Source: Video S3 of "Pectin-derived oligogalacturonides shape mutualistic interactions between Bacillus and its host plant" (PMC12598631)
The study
The authors examine how the root-associated bacterium Bacillus velezensis interacts with its host plants, tomato and Arabidopsis. Its two pectin-degrading enzymes cut pectin of the plant cell wall into short oligogalacturonides (mostly 2-7 sugar units, called OG-B). They test how plants respond to these fragments, using longer ones (10-15 units) as a reference.

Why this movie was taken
It is one of three matching movies of root tip treatment: water (S1), long fragments (S2) and OG-B (S3, this one). A 5-day-old Arabidopsis seedling root expresses the calcium reporter UBQ10::GCaMP3 (brighter when cytosolic calcium is higher). 10 µl of OG-B at 50 µg/ml was applied at the root tip. Single panel, fluorescence stereomicroscope; pseudo-colour from dark blue (low, 3000) to red (high, 8500). The methods state 6 min of recording after application at one frame per 2 s, which fits the 181 frames; no clock is printed. Scale bar 0.05 cm. The root end at the top is probably the treated tip, but no label says so.

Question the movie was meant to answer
Does cytosolic calcium change along the root after OG-B is applied at the tip, and if so when, where and how strongly?

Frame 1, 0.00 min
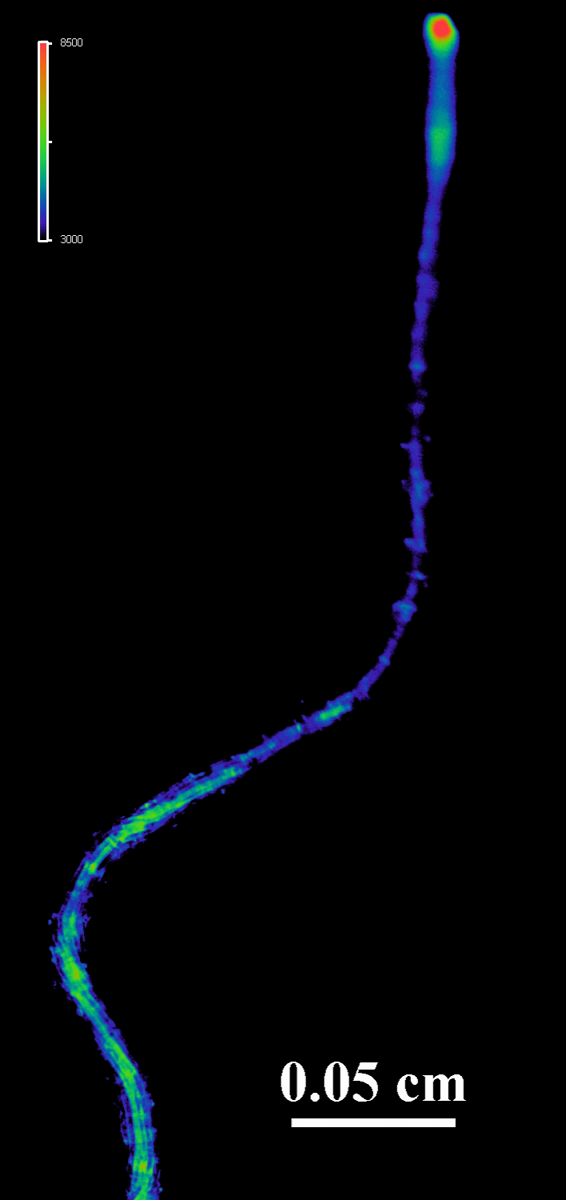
This is a living Arabidopsis root whose cells carry GCaMP3, a sensor that brightens when calcium binds it in the cytosol. Plant cells normally keep cytosolic calcium very low by pumping it into the vacuole, the wall space and the ER, so opening channels briefly can produce a large signal. In earlier work, pectin fragments acted as signs of wall damage and triggered such calcium influx, upstream of reactive oxygen and defence gene expression. The experiment asks whether the short OG-B fragments do this, and whether any response stays at the tip or spreads shootward through untreated cells.

At the start, the extreme apex, probably root cap and neighbouring meristem, already reaches the top of the scale. A second, moderate maximum lies about 0.35 mm behind it, probably near the transition to elongation. The thinner root beyond is close to the lower limit, while the older part toward the shoot is brighter in lengthwise strands, consistent with elongated cell files or vascular tissue.

GCaMP3 is read by intensity alone, so dense cytoplasm, tissue thickness and expression level also shape this pattern. Because recording began after application, the bright apex could be resting signal or an early response; changes over time must decide.

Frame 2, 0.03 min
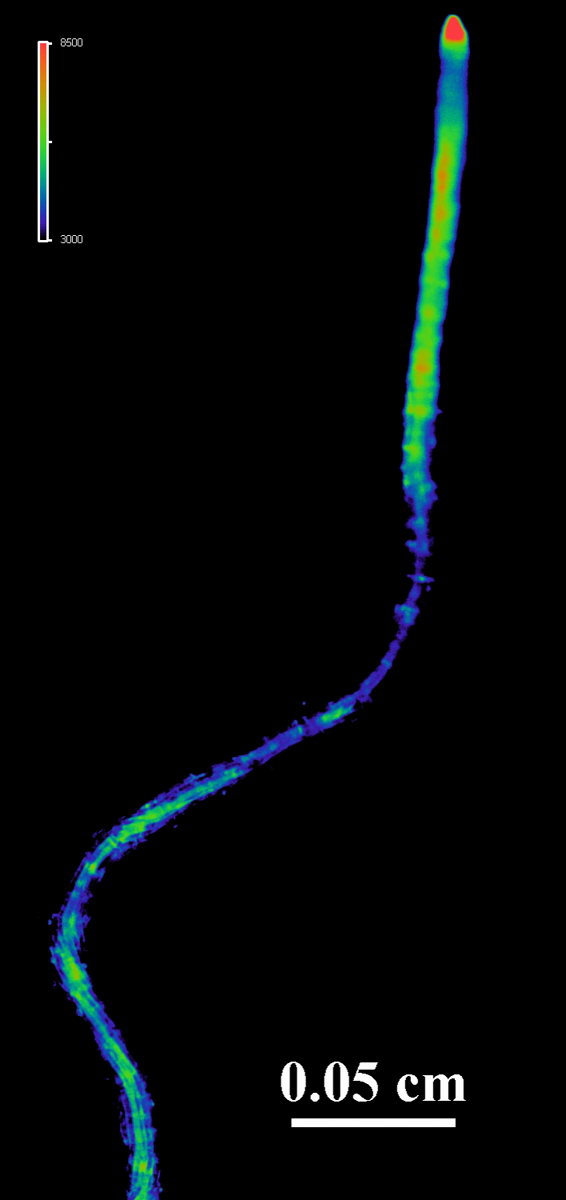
Cytosolic calcium has apparently risen steeply through the elongation zone and probably into the early differentiation zone. GCaMP3 goes from near the bottom of the scale to its middle or upper part from about 0.3 to 1.4 mm behind the apex, while the meristem just behind the bright cap stays low. The older root is unchanged, so this is not a general change in illumination.

Open plasma-membrane channels, perhaps with release from internal stores, could raise calcium this fast. Covering about 1 mm within a nominal 2 s would need a wave at or above the roughly 400 µm/s reported for salt-triggered root waves. Wetting of this whole stretch by the droplet, with cells responding together, is at least as likely.

The tip has also shifted sideways, so touch, osmotic change or altered focus could contribute; the water control must separate these from OG-B perception. The jump also suggests that the first frame may precede application, contrary to my earlier note.

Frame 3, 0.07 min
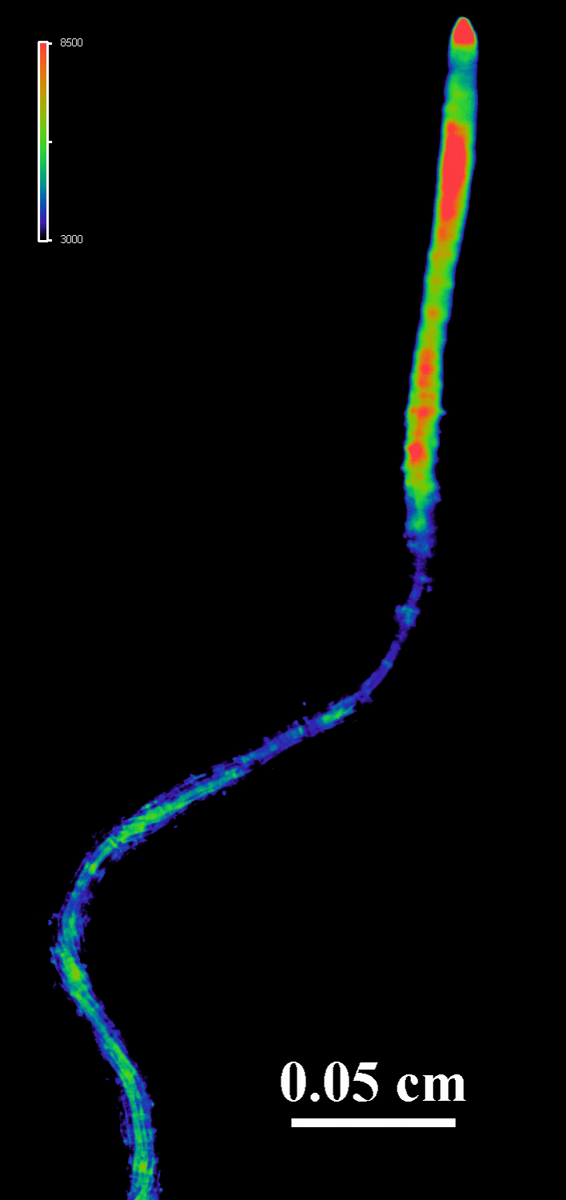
Cytosolic calcium is still climbing in the cells that had already responded. GCaMP3 now reaches the top of the scale from about 0.3 to 0.6 mm behind the apex, probably the transition and early elongation zones, with a second, patchier maximum at about 1.0 to 1.35 mm. Influx is therefore still outpacing the pumps, and cells here may carry more channels or receptors, or simply more sensor-filled cytoplasm. The meristem behind the cap has risen only modestly.

The shootward edge has barely moved, whereas a wave at 400 µm/s would have gone another 0.8 mm. This favours cells responding together where the droplet wets them, although the thin, dim root beyond could hide a weak signal.

In other studies, root responses to the bacterial peptide flg22 also began in the elongation zone, but only after a longer delay. A rise within seconds also fits touch or osmotic shock, so OG-B perception is not yet established.

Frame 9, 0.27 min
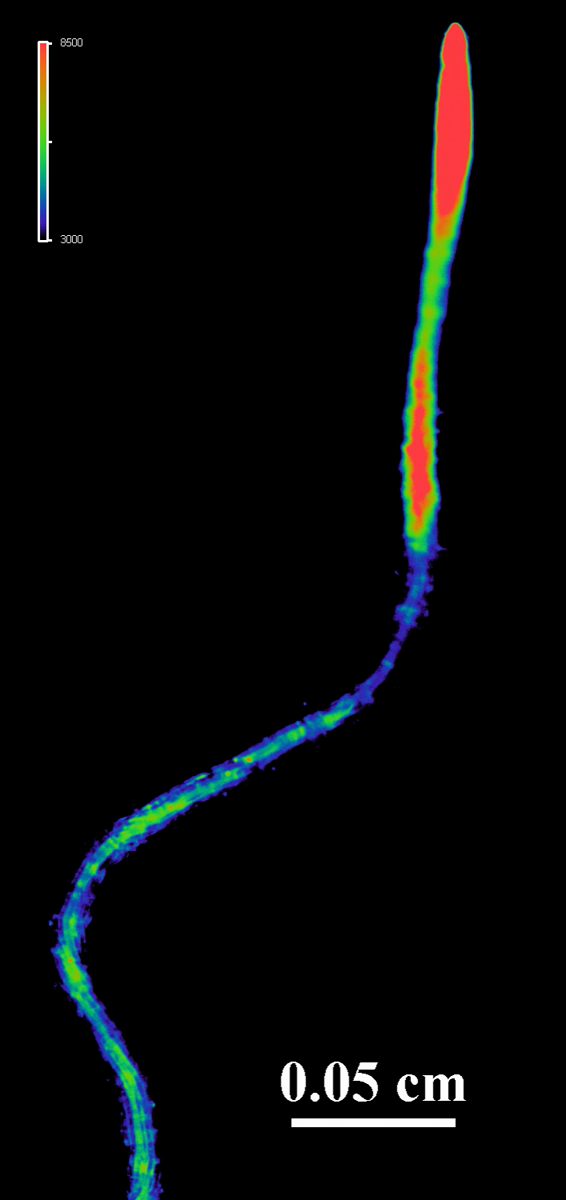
Meristem cells have now joined the response, and calcium rose there in sequence rather than all at once. GCaMP3 reached the top of the scale first beside the transition zone and then progressively nearer the apex, closing a gap of about 0.2 mm in roughly 6 s (about 40 µm/s). The signal therefore travels tipward, either relayed between cells or because meristem cells respond later. From cap to early elongation zone the display is saturated, hiding the true peak. A root given only water, in the study's matching movie, shows the same jump and tipward filling within its first 10 s, so this first transient need not involve OG-B; elsewhere, a drop of plain medium also raised root calcium, probably through touch or hypo-osmotic shock (PMC7503278).

Cells about 0.7 to 1.0 mm behind the apex already show falling calcium, so pumps there probably now outpace influx. The second maximum has strengthened and widened shootward, to about 1.5 mm, though its tipward side has begun to dim. Its edge advanced only about 0.1 mm in 12 s. Beyond a nearly unchanged stretch at 1.9 to 2.1 mm, mature cells at about 2.3 to 2.5 mm brighten faintly, from roughly 15 to 30% of the scale. No front links them to the tip, and a shift of the root there of about 10 µm leaves a change of focus possible.

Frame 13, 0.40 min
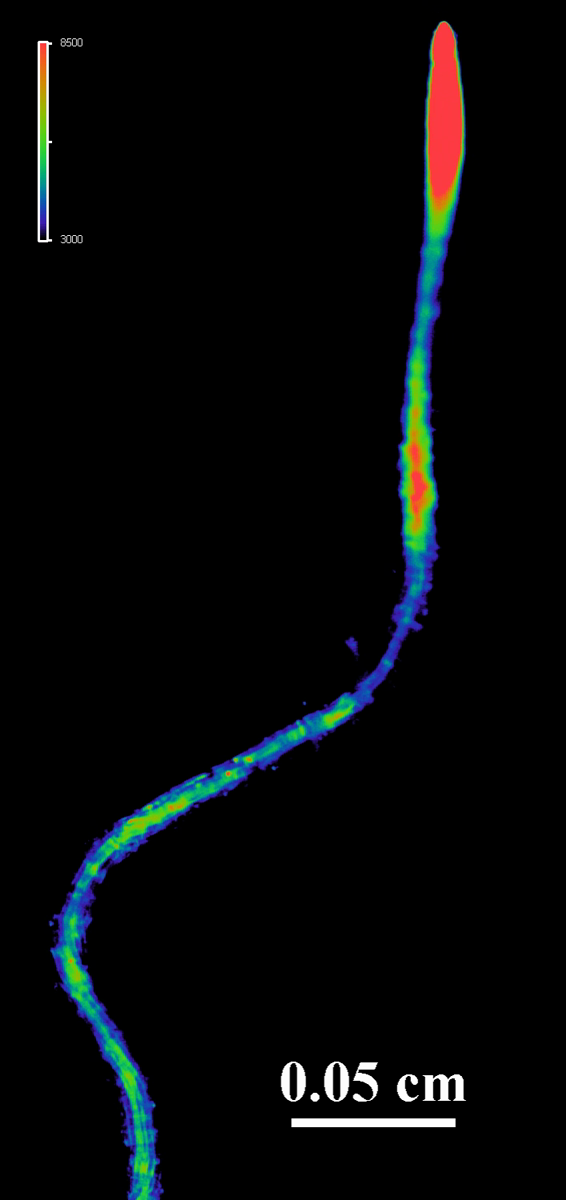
Calcium removal now dominates in the elongation zone. Between about 0.65 and 1.0 mm behind the apex, GCaMP3 falls steadily over 8 s from mid-scale to the lower part, and since this sensor releases calcium in about a second or less, the decline should largely follow cytosolic calcium itself. Channels have probably closed while Ca²⁺-ATPases and Ca²⁺/H⁺ exchangers move calcium into the vacuole, ER and wall.

Recovery spreads both ways from this stretch: the saturated tip zone retreats about 0.06 mm tipward, and the second maximum shrinks mainly from its tipward side to a core near 1.3 to 1.45 mm. Its shootward boundary stays near 1.6 mm. Farther back, mature cells at about 2.2 to 3.0 mm brighten modestly and nearly together, by some 5 to 15% of the scale, while the stretch at 1.9 to 2.1 mm gains less. A mild response has therefore begun well behind the tip, without a front leading to it.

The meristem remains saturated. It responded later, and its small vacuoles may offer less storage, but abundant sensor could also hide a decline. So brief a transient in elongating cells still fits a mechanical or osmotic response as well as OG-B perception.

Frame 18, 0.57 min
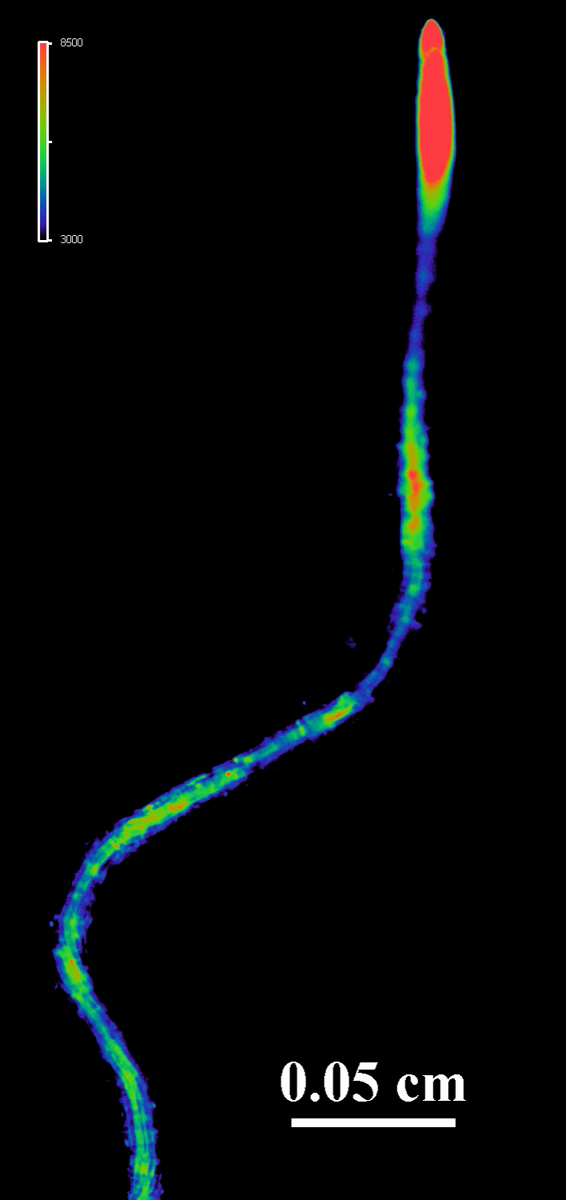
Cells in the elongation zone have nearly finished clearing their calcium. About 0.65 to 1.0 mm behind the apex, GCaMP3 drops quickly for roughly 6 s, then levels off near the bottom of the scale, close to its starting level. This slowing is expected when pumps have restored low calcium after channels close. The transient there has lasted only about half a minute, with no second rise so far.

Recovery continues tipward, with the saturated zone retreating another 0.04 mm or so. A thin line just below saturation now separates the cap from the meristem, perhaps the first sign of decline in the cells that filled last.

The second maximum weakens around 1.4 mm, while cells at about 1.6 to 1.75 mm brighten modestly, as does a small patch near 2.2 mm. Calcium may thus be creeping shootward, slowly and weakly, by cell-to-cell relay or spreading liquid; these increases are still too small to establish a long-distance wave.

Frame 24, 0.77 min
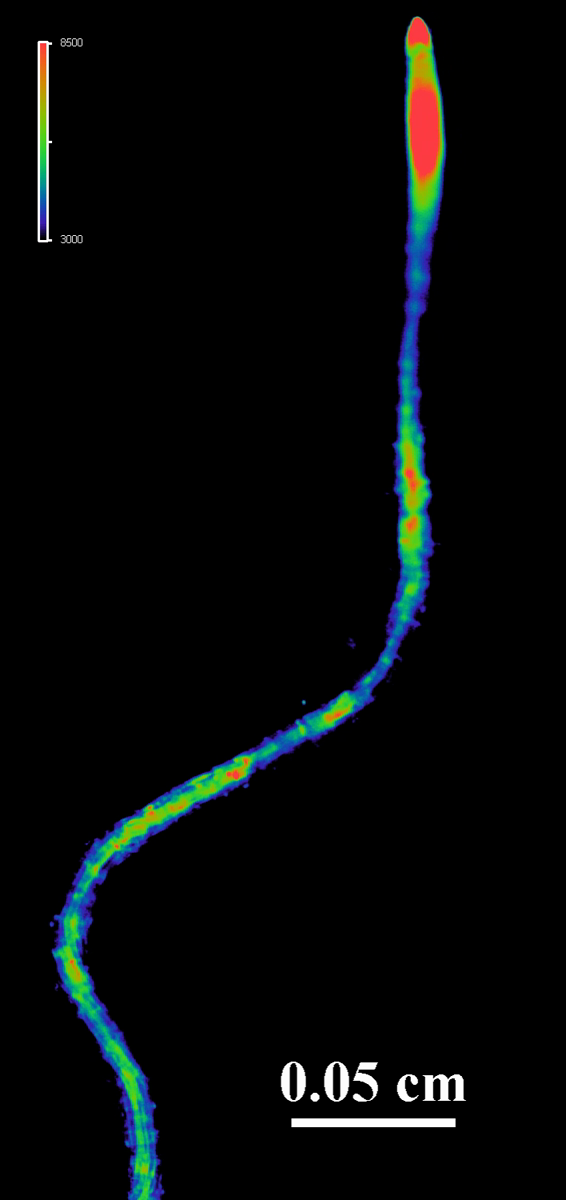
Meristem cells behind the cap are now clearing their calcium, although they filled last. From about 0.1 to 0.22 mm behind the apex, GCaMP3 falls out of saturation, first beside the cap and then progressively shootward, at roughly 10 µm/s. Cells nearest the cap were saturated for only about half a minute, so small vacuoles do not prevent quick recovery, as I had suggested; export to wall and ER may suffice. The transition zone, saturated from about 0.22 to 0.48 mm, recovers more slowly, perhaps because influx continues or because it holds more sensor.

Cells at about 0.65 to 1.0 mm brighten slightly but steadily, without approaching their first peak. This may be a weak second influx, or a change of focus as the tip drifts sideways.

The second maximum gains a new focus near 1.58 mm beside its fading core at 1.4 mm, and a patch at about 2.5 to 2.6 mm now brightens sharply, from roughly 35 to 60% of the scale. Cells just shootward of that patch had begun to brighten earlier, and the stretch at 1.9 to 2.1 mm still rises only weakly. The order therefore does not trace one front moving out from the tip; separate sites seem to be responding on their own schedule.

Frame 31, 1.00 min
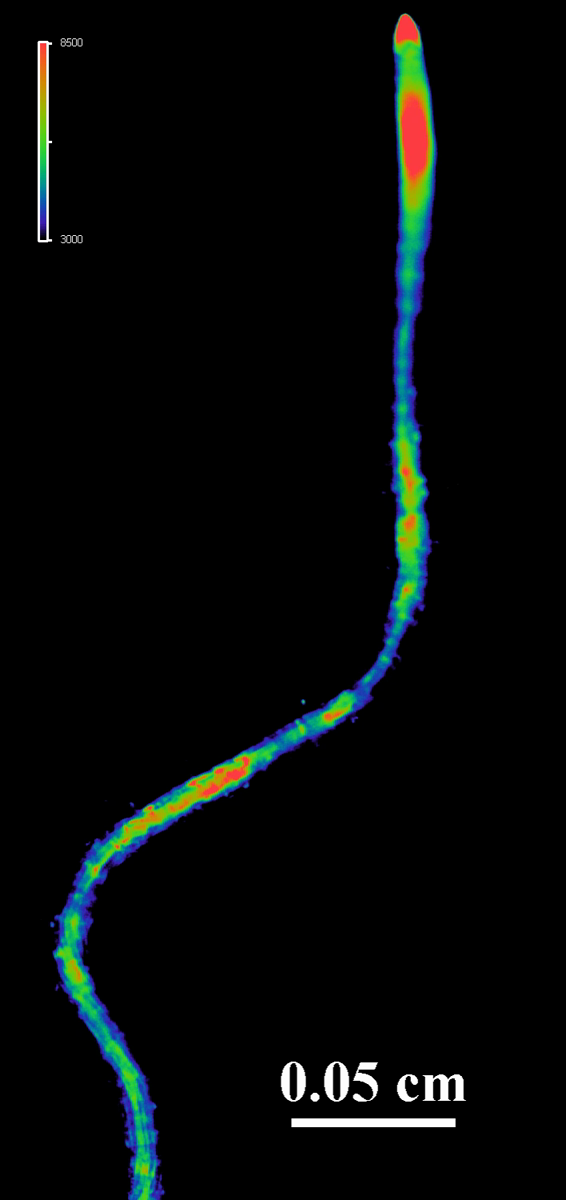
Cells in the mature root are now raising their calcium while the meristem continues to recover. At about 2.5 to 2.75 mm behind the apex, GCaMP3 builds over 14 s from a small focus to a patch at the top of the scale, growing mainly shootward by roughly 0.15 mm (about 10 µm/s). Root here stays still, and tissue farther shootward hardly changes, so movement or illumination is an unlikely cause. This strengthens the case for a delayed shootward response, but the dim stretch near 1.9 to 2.1 mm still shows no front linking it to the tip. Relay through inner tissues or liquid creeping along the surface both remain possible.

Elongating cells at about 0.6 to 1.0 mm also brighten steadily and nearly together, now reaching the lower-middle scale. A second, slower influx seems more likely than before, though the tip is still drifting. The meristem keeps dimming, and the saturated transition zone shrinks slowly, mostly at its tipward end and flanks, as removal gradually exceeds influx.

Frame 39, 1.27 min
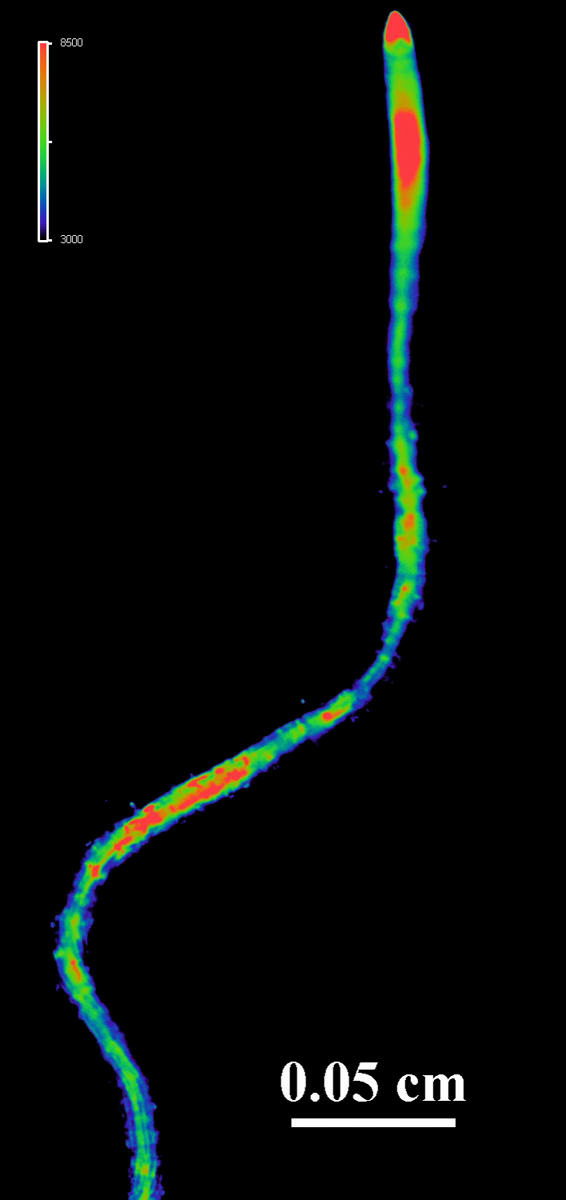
Mature root cells keep recruiting their shootward neighbours into the calcium rise. The saturated GCaMP3 patch, which reached about 2.65 to 2.75 mm behind the apex, lengthens to roughly 2.9 mm in 16 s (about 10 to 15 µm/s), with small foci brightening near 3.05 and 3.35 mm. Its tipward end stays bright, so influx there still matches or exceeds removal. This is far slower than the roughly 400 µm/s of the fastest reported salt wave, but close to the 5 to 12 µm/s measured for salt- and osmotically-triggered waves in another GCaMP3 root study (PMC9871814). It fits relay between cells or advancing liquid. The stretch near 1.9 to 2.1 mm brightens only slightly and shows no sharp front.

Elongating cells from about 0.5 to 1.15 mm also brighten steadily and nearly together, making a second, slower influx likely, though still weaker than the first peak. It probably explains why the saturated transition zone now shifts shootward: its tipward end retreats as meristem-side cells recover, while its shootward end advances about 0.04 mm. The delay might suggest ligand perception, but elongating cells of the water-treated root make the same second rise at the same time, so it is more likely a reaction to the added liquid or handling.

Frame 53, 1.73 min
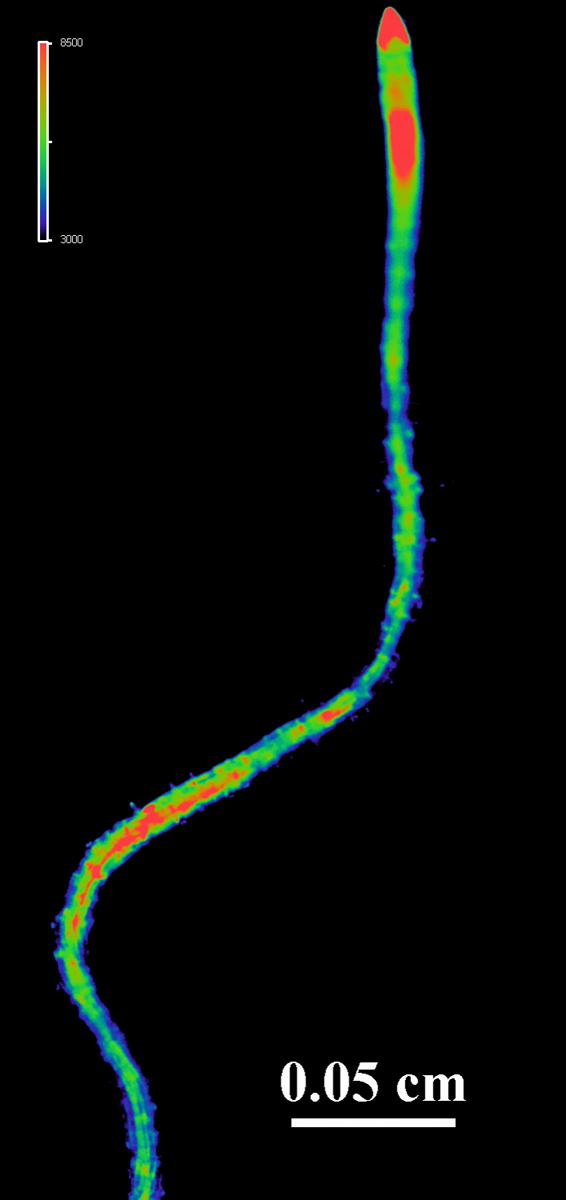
The second calcium rise is now leaving the early elongation zone and appearing on both sides of it, much as the first did. GCaMP3 falls from about 0.5 to 0.75 mm behind the apex, and the saturated transition zone shortens at its shootward end. Meanwhile, meristem cells at about 0.2 to 0.3 mm climb again toward saturation, and cells near 1.05 mm brighten gradually. Opposite changes in neighbouring zones are hard to explain by focus or drift, so a second, slower transient is now well supported. Renewed channel opening probably drives it; the water-treated root does the same, so OG-B is not needed for it.

The mature-root response now behaves as a moving band. Cells at about 2.5 to 2.7 mm begin recovering, while saturation extends along narrow files from about 2.95 to 3.3 mm, at roughly 10 to 15 µm/s. Such a front with recovery behind it fits cell-to-cell relay, though brief responses to creeping liquid could look similar. The thin root at 1.9 to 2.1 mm has also risen, from near the floor at the start to 30 to 40% of the scale, and 2.2 to 2.3 mm is higher still, so the tip and the band are now joined by a weak, graded response. In the water-treated root, cells beyond about 2.2 mm show no comparable rise, so this band is the better candidate for an OG-B effect, though from one root each. The early maximum at 1.4 to 1.65 mm fades.

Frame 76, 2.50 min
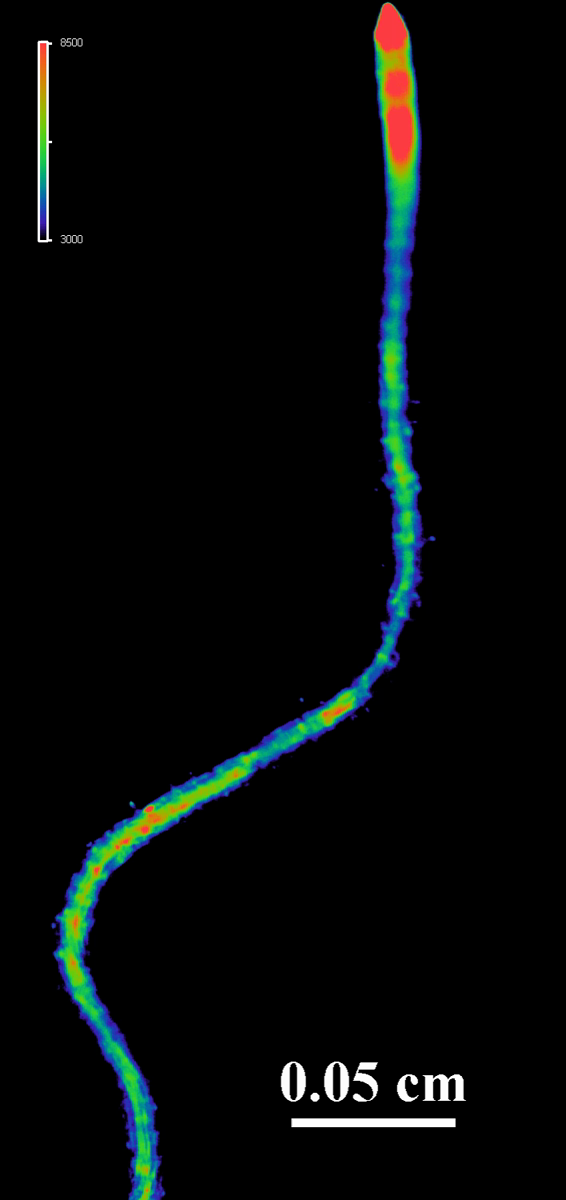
Meristem cells are now in a second calcium peak, while elongating cells behind them return toward low calcium. From about 0.2 to 0.3 mm behind the apex, GCaMP3 climbs over roughly 30 s from a small focus into saturation, and cells nearer the cap then begin to brighten. The rise builds mostly in place, much more slowly than the first tipward sweep, so slower influx in these cells is likelier than a fast relay. Between about 0.55 and 0.95 mm, calcium falls most in the first half-minute, then slows as pumping restores a low level. The weak maximum near 1.1 mm crests and fades.

In the mature root, removal now dominates. The saturated band breaks into small foci near 2.9 and 3.3 mm, with no clear advance beyond. The front I described at 1.73 min has therefore apparently stalled, which argues against a self-sustaining wave and suits a fading relay or liquid that stopped spreading. Bleaching may add to the widespread dimming, but cannot explain the meristem's rise.

